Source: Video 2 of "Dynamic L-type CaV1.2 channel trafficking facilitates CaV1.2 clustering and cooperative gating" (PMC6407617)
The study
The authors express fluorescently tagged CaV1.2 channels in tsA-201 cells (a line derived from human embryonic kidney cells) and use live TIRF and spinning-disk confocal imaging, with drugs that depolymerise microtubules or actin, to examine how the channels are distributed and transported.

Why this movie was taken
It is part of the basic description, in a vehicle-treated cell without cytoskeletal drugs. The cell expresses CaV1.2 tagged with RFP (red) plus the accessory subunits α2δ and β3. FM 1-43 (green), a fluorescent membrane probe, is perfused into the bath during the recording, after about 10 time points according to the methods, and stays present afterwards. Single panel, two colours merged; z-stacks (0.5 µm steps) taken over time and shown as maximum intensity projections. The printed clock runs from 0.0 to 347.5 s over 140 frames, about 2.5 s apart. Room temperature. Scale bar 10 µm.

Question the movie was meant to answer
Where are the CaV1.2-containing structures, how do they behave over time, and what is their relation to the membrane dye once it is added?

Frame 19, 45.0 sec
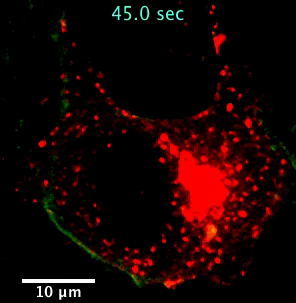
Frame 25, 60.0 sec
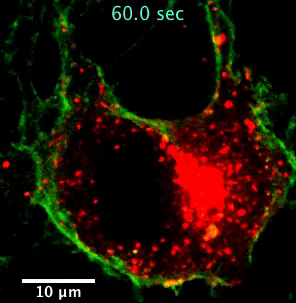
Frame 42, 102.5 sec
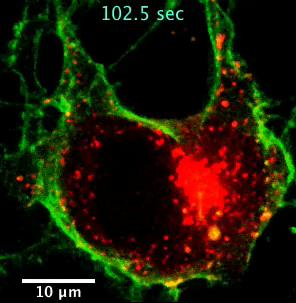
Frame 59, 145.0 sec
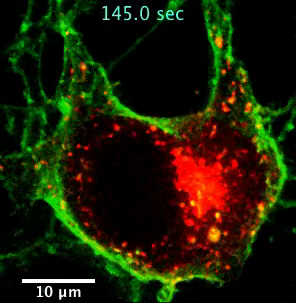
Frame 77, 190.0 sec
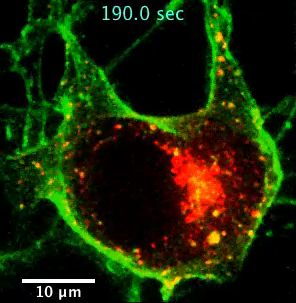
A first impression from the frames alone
A thin, straight FM 1-43 line inside the perinuclear mass appears before the mass fills; it could be a surface-connected invagination such as a ciliary pocket. Seen: a narrow, nearly straight dye line a few micrometres long appears across the lower mass soon after the surface loads. It is faint at 60 s, distinct by 67.5 to 77.5 s, and looks brighter at its inner end near 97.5 s. It keeps its place and orientation until about 197.5 s, when the brightening core hides it. The core later brightens around its inner part. Established: FM 1-43 quickly stains membrane continuous with the surface, whereas endosomes depend on vesicle delivery; primary cilia can sit in a deep pocket beside the centrosome, where recycling endosomes also cluster. Inference: an early, straight, fixed line fits a deep membrane fold, ciliary pocket or long surface-connected tubule better than scattered endosomes. If so, the pericentrosomal compartment could receive dye from nearby surface membrane as well as from vesicles arriving from the margin. An ordinary fold above or below the mass is still the main rival.

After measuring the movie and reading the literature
A straight dye-filled rod in the perinuclear mass
In one cell, soon after a membrane dye stains the surface, a straight rod about 4 µm long lights up over the channel-rich mass beside the nucleus while the mass is still almost dark, but the flattened movie cannot show whether the rod opens to the surface, is an internal tubule, or lies above or below the mass.

Whether this rod is connected to the cell surface cannot be tested here. That needs the original z-planes, dye washout, blocked endocytosis or marker proteins, and the movie is a flattened projection. What follows rests on one rod in one cell; none of comparable form was seen in the two other usable FM movies.

The observation itself is sound. After FM 1-43 arrives, a straight rod about 4.1 µm long and 0.5 µm in apparent width lights up over the lower part of the perinuclear CaV1.2 mass. Nothing is there before the dye, although red is already saturated. It drifts and tilts slightly, so it is not a camera column.

The cell margin reaches half its level at frame 22, a nearby fold at 24, and the rod at 27-30. Over frames 24-45 the rod is far brighter than the surrounding mass, which reaches half its final level only at 74-80. Faint dye is nevertheless present in the mass from about frames 28-30, so the rod leads it without preceding all uptake. The rod's contrast levels off roughly, though its raw brightness keeps rising. Both ends appear together and the beaded middle follows.

The first reader's ending needs correcting. The rod is not just hidden by the core: its lower third fades between frames 74 and 93, where the background is still low.

Two explanations are nearly tied. Early loading, straightness and sharp ends favour membrane still continuous with the surface, whether fold, protrusion or inward tube. Beading, the lag behind the surface, alignment with a tapering CaV1.2 lobe and loss of the lower end favour a tubular endosome. The authors measured CaV1.2 tubules of similar size. A separate round spot beside the rod also takes up dye early, so early dye alone does not prove a surface opening. Only length, shape and position argue for a ciliary pocket.

Timing adds doubt. By eye, the paper's 9.9 min panel resembles about frame 85, printed near 210 s, while its 1 min panel fits the printed clock. A slower true clock would give endocytosis more time.

The paper text and legends I read do not mention the rod; Figure 2 follows a marginal vesicle and Figure 6 plots bulk dye. Surface-derived tubules and tubular recycling endosomes are known in other cells. I conclude: observation confirmed except for its ending, mechanism undecided, ciliary pocket unsupported.

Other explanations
1. Tubular endosome, or endosomes strung on a microtubule: about 43%, practically a tie. For: beaded filling, lag after the margin, alignment with the lobe, shortening, later merging with the core, and a discrete spot beside it (218,214) that also loads early (22 before dye, 62 at frame 22, 115 at frame 28). The source paper's CaV1.2 tubules have mean radii of 231 nm and 2500 nm, about 0.46 by 5 µm. Against: straightness and stasis for about 50 frames.
2. Primary cilium or ciliary pocket: about 8%, counted separately. For: length, straightness, position. Against: no marker, centrosome not located, lower end fades.
3. Artefact: about 4%. Against: absent before dye, drifts and tilts. Saturated red and the codec do distort early green values.
TIMING CAVEAT, by eye: Figure 2A's 9.9 min panel resembles frames 83-86, printed 205-213 s, implying about 7 s per frame, while its 1 min panel fits the printed clock near frame 21. If the slower clock holds, the rod's lag behind the margin is 35-56 s rather than 13-20 s, leaving more time for endocytosis.

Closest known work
Nearest: PMC6407617 (source, opened): same cell, CaV1.2 tubules of comparable size and FM uptake by CaV1.2 structures. Left as new: one early, nearly static FM-stained rod over the perinuclear mass, with mechanism unknown.
PMC5537229 (opened, passages): plasma-membrane tubular networks of clathrin-independent endocytosis, up to tens of µm. Same: long surface-derived tubules. Differs: W13-induced, COS1 cells, no FM kinetics.
PMC4214196 (opened, passages): MICAL-L1 tubular recycling endosomes in HeLa cells. Same: tubules of the recycling system. Differs: fixed, marker-based, no dye access.
Abstracts only: PMC6912536 (GRAF1 tubular invaginations in T cells); PMC8203412 (Rab10 tubules moving to the Golgi region in macrophages); PMC3555806 (cilium-Golgi continuum in chondrocytes). Searches returned no paper on an FM-stained ciliary pocket in HEK or tsA-201 cells; the search covers titles and abstracts only.

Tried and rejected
Camera-column or codec stripe: rejected, the line drifts and tilts. Crosstalk from saturated red: rejected, no line before dye. Line merely masked at frame 80: rejected for its lower third. Hidden green under saturated red: it shifts the line's half-level from frame 30 to 27, not enough to equal the margin at 22 or fold at 24.
Went against or failed to help the surface reading: lag behind margin and fold; early-loading separate spot; beaded filling; fading lower end; raw signal keeps rising; no repeat in Videos 4 or 17; possible slower clock.
Inconclusive: the oriented detector found the line (207,201) but was not calibrated as a null test; co-movement with lobe, mass or cell edge was too noisy to separate. Concentric ridges in Video 17 look like surface folds projected over a cell, so folds can appear in such projections.

